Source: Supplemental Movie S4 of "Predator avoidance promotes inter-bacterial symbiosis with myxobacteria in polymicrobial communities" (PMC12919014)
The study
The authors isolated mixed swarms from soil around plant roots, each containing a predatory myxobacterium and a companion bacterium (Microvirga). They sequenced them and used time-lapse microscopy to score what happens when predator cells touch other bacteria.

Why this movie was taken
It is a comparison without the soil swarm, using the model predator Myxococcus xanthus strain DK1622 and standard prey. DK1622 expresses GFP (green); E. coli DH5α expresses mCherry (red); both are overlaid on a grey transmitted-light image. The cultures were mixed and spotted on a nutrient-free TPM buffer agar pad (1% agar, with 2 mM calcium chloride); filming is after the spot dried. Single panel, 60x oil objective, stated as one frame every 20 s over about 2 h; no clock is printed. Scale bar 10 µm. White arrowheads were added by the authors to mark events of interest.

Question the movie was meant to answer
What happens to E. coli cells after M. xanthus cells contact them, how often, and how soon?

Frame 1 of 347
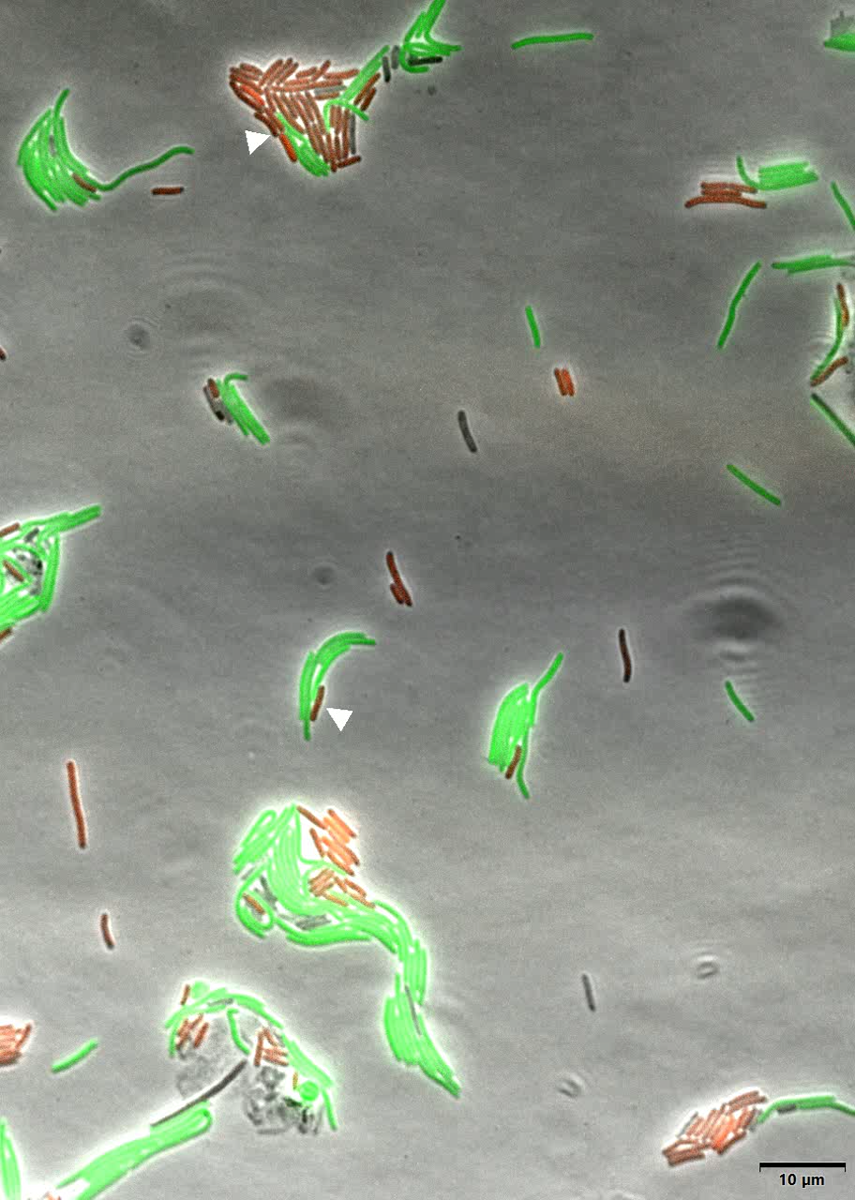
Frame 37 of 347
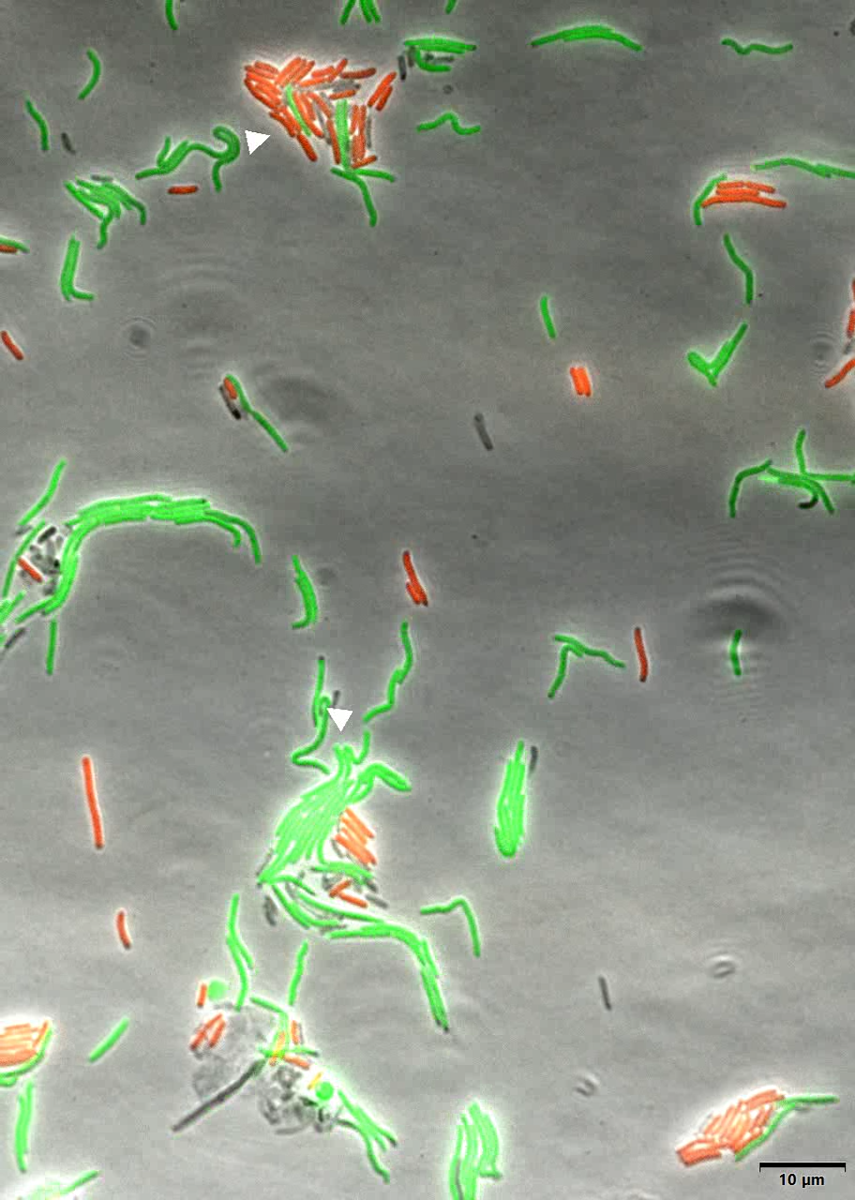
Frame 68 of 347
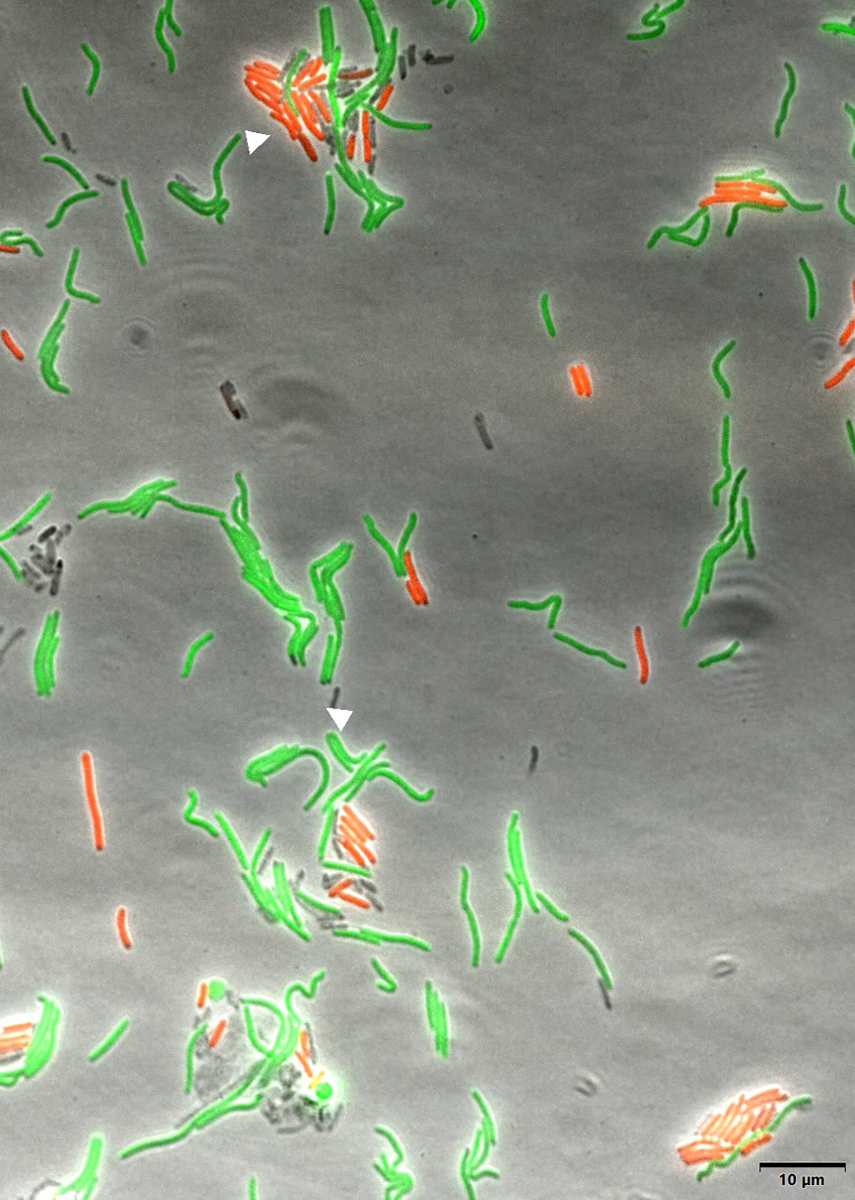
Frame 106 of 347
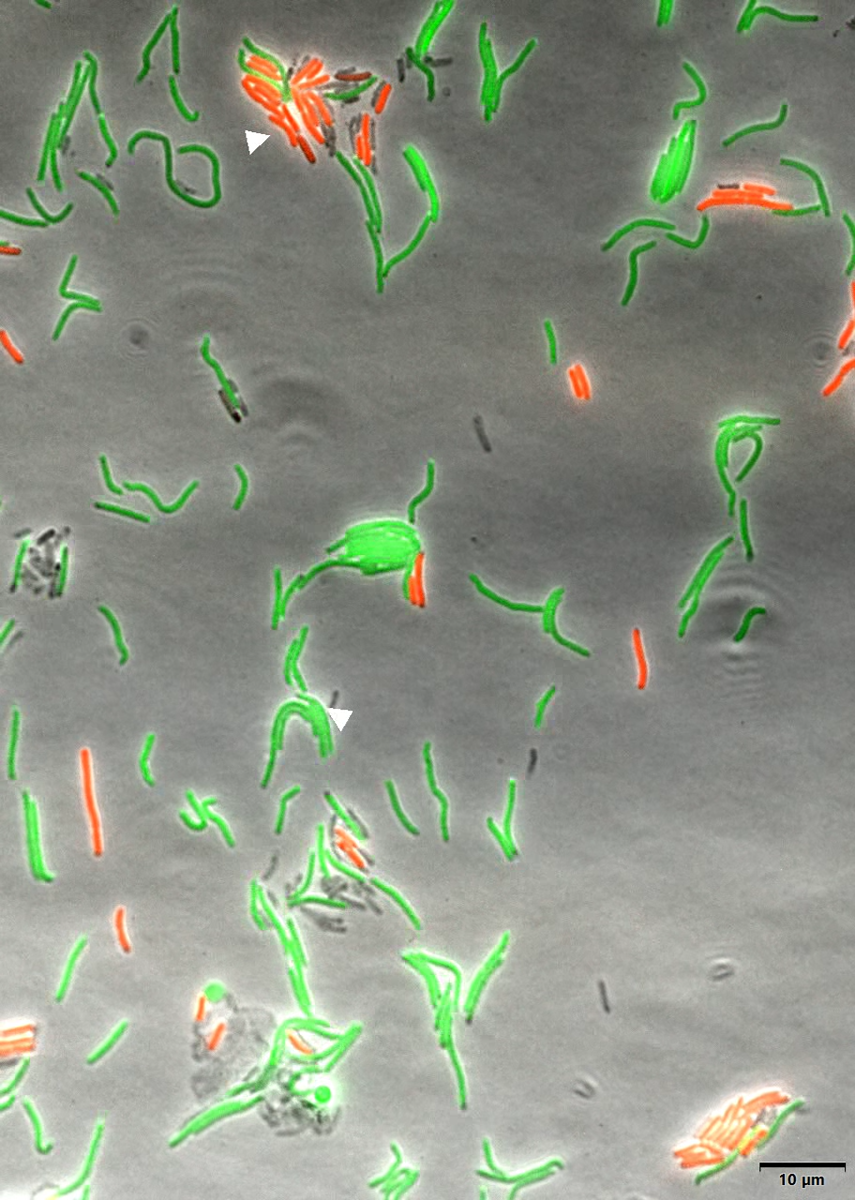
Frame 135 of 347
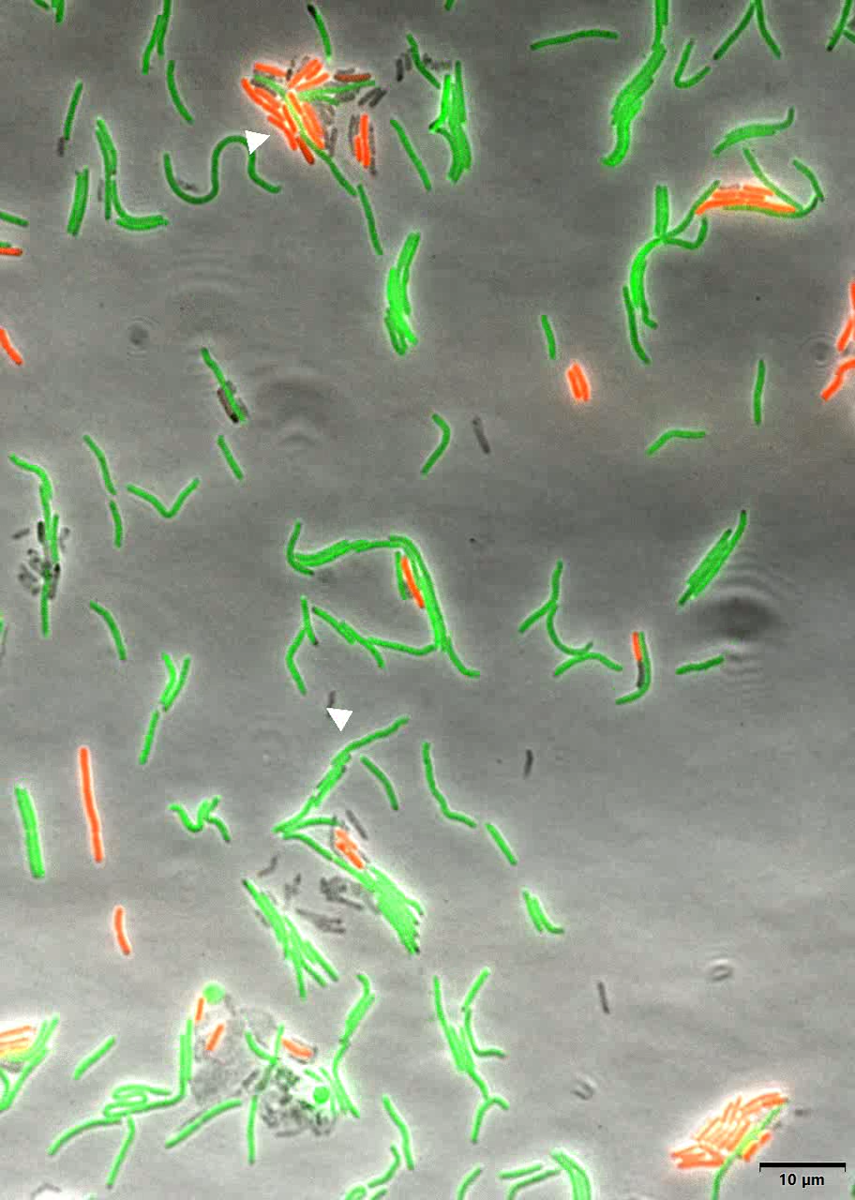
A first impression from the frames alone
Contacted survivors appear growth-arrested although still mCherry-positive. Seen: the central survivor stays near 6.6 µm and the lower microcolony's last cell near 4.4 µm through long, repeated predator contact, while untouched cells elsewhere lengthen. Inference: contact may injure or depolarise prey without a leak large enough to release mCherry, giving a sublethal state that a lysis-only score counts as survival. It would mean contact has at least two outcomes besides no effect. Alternatives are pre-existing dormancy (which could also explain resistance), mechanical confinement or local nutrient differences; only two cells support it.

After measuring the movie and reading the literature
Touched survivors did not lengthen; cause not shown
Two E. coli cells that survived long contact with a predatory bacterium did not lengthen, but one showed no measurable growth before it was touched, the other was never seen untouched, and one touched row of cells kept growing, so the movie does not show that contact stopped growth.

When Myxococcus xanthus touches E. coli, some prey abruptly lose mCherry and others keep it. The first reader saw two survivors that stayed the same length and suggested that contact had arrested their growth. The decisive test, a change of growth at first contact in many individual cells, cannot be completed here: one of the two cells has only 13 minutes before contact and the other none.

The lengths themselves are right in 2 of 2 cells. The central survivor is about 52 px early and 54 px late (6.1-6.4 µm), 0.8 %/h from frame 130 on; the lower cell stays at 35 px, 0.3 %/h. The same method finds growth in 4 of 4 untouched units, 39-55 %/h.

The cause is not shown. The central survivor is first touched at frames 39-42 and had no detectable growth before (51.9 to 51.6 px; -14 to 33 %/h, a wide interval), nor any break at contact. Predators surround the lower cell's colony from frame 1. One row at top right, with predators alongside, lengthened at 46 %/h, equal to untouched cells, and its three survivors at 29 %/h later. Contact therefore does not always stop growth.

The count also has evidence on the other side. Of five touched, long-surviving units, one clearly grew in contact, two were flat, one was mixed and one unresolved. In the mixed doublet a cell grew, was touched at about frame 152, lengthened a little more, divided near frame 200, and its daughters then stopped lengthening. I leave 18% for real contact-linked arrest in some cells.

I favour growth differences independent of contact, about 67%. The prey came from LB onto a nutrient-free pad. An almost untouched cell slowed from 55 to 25 %/h. In S2, 17 of 28 E. coli clusters gained area but only 1-25% in 290 frames, although contact was not scored there. Starvation as the reason is inference. Dormancy as protection is untested: the central survivor's neighbour died.

The source paper scores only lysis within ten minutes or none, and its one figure of this experiment, Figure 6, shows no prey growth. The nearest paper opened reports lysis after about 26% of contacts, so non-lethal contact is known. What is new is only the survivors' lengths in one movie. The practical lesson is modest: record prey growth before contact before calling survivors injured.

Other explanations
1. Contact stops growth in some prey without mCherry loss (about 18%). FOR: 4 of 4 untouched units grow against 1 of 5 touched; doublet grows before contact and its daughters do not after it. AGAINST: the row grows during contact; the doublet's right cell kept lengthening from about 40 to 43 px after first contact and divided; slowing also occurs without contact; A shows no break.
2. Pre-existing dormancy that also protects from killing (about 8%). FOR: A survives about 300 frames with predators near or against it; the right cell, left long cell and lower half of the left short cell, all growing, lost mCherry soon after contact. AGAINST: A's neighbour lost mCherry at about frame 121-123, cells of B's colony died, and growing row cells survived tens of minutes. Neighbours' growth was not measured singly.
3. Mechanical confinement (about 4%). AGAINST: A lies in the open with free poles in many frames; not excluded for B or the doublet.
4. Brightness or segmentation artefact (about 3%). AGAINST: brightening lengthens masks, and the same masks find growth elsewhere. FOR: compression blocks and neighbour blur affect the doublet, and B before frame 138.

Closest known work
PMC8460266 (eLife 2021; passages opened) is the nearest: M. xanthus kills E. coli by contact through the Kil system, about 26% of wild-type contacts end in lysis, and prey fluorescence stays stable for about 5 min and then vanishes at once. Same: contact, abrupt label loss, many non-lethal contacts. Left as new: only a measurement of survivor length in one movie, without a demonstrated cause.
Not opened, seen as search abstracts: PMC12075869 (Kil pilus); PMC10728724 (E. coli genes that change susceptibility); PMC6889166 (a Serratia type VI effector that depolarises target cells and inhibits growth, a precedent in another system).
Five title/abstract searches gave no paper on elongation of M. xanthus-contacted survivors.

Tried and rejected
First automatic seeds missed several cells and were replaced. The doublet's joint length fell after contact, but through division and sliding, so its cells were profiled singly; daughter lengths are inflated by blur and used only for trend. B cannot be isolated before about frame 138. Top and bottom-right microcolonies were viewed, not measured per cell. S2 clusters were measured by area without contact scoring, so no touched-versus-untouched rate is claimed there. The tool calls are used up, so S3 was not viewed and contact time per prey cell was not tabulated.

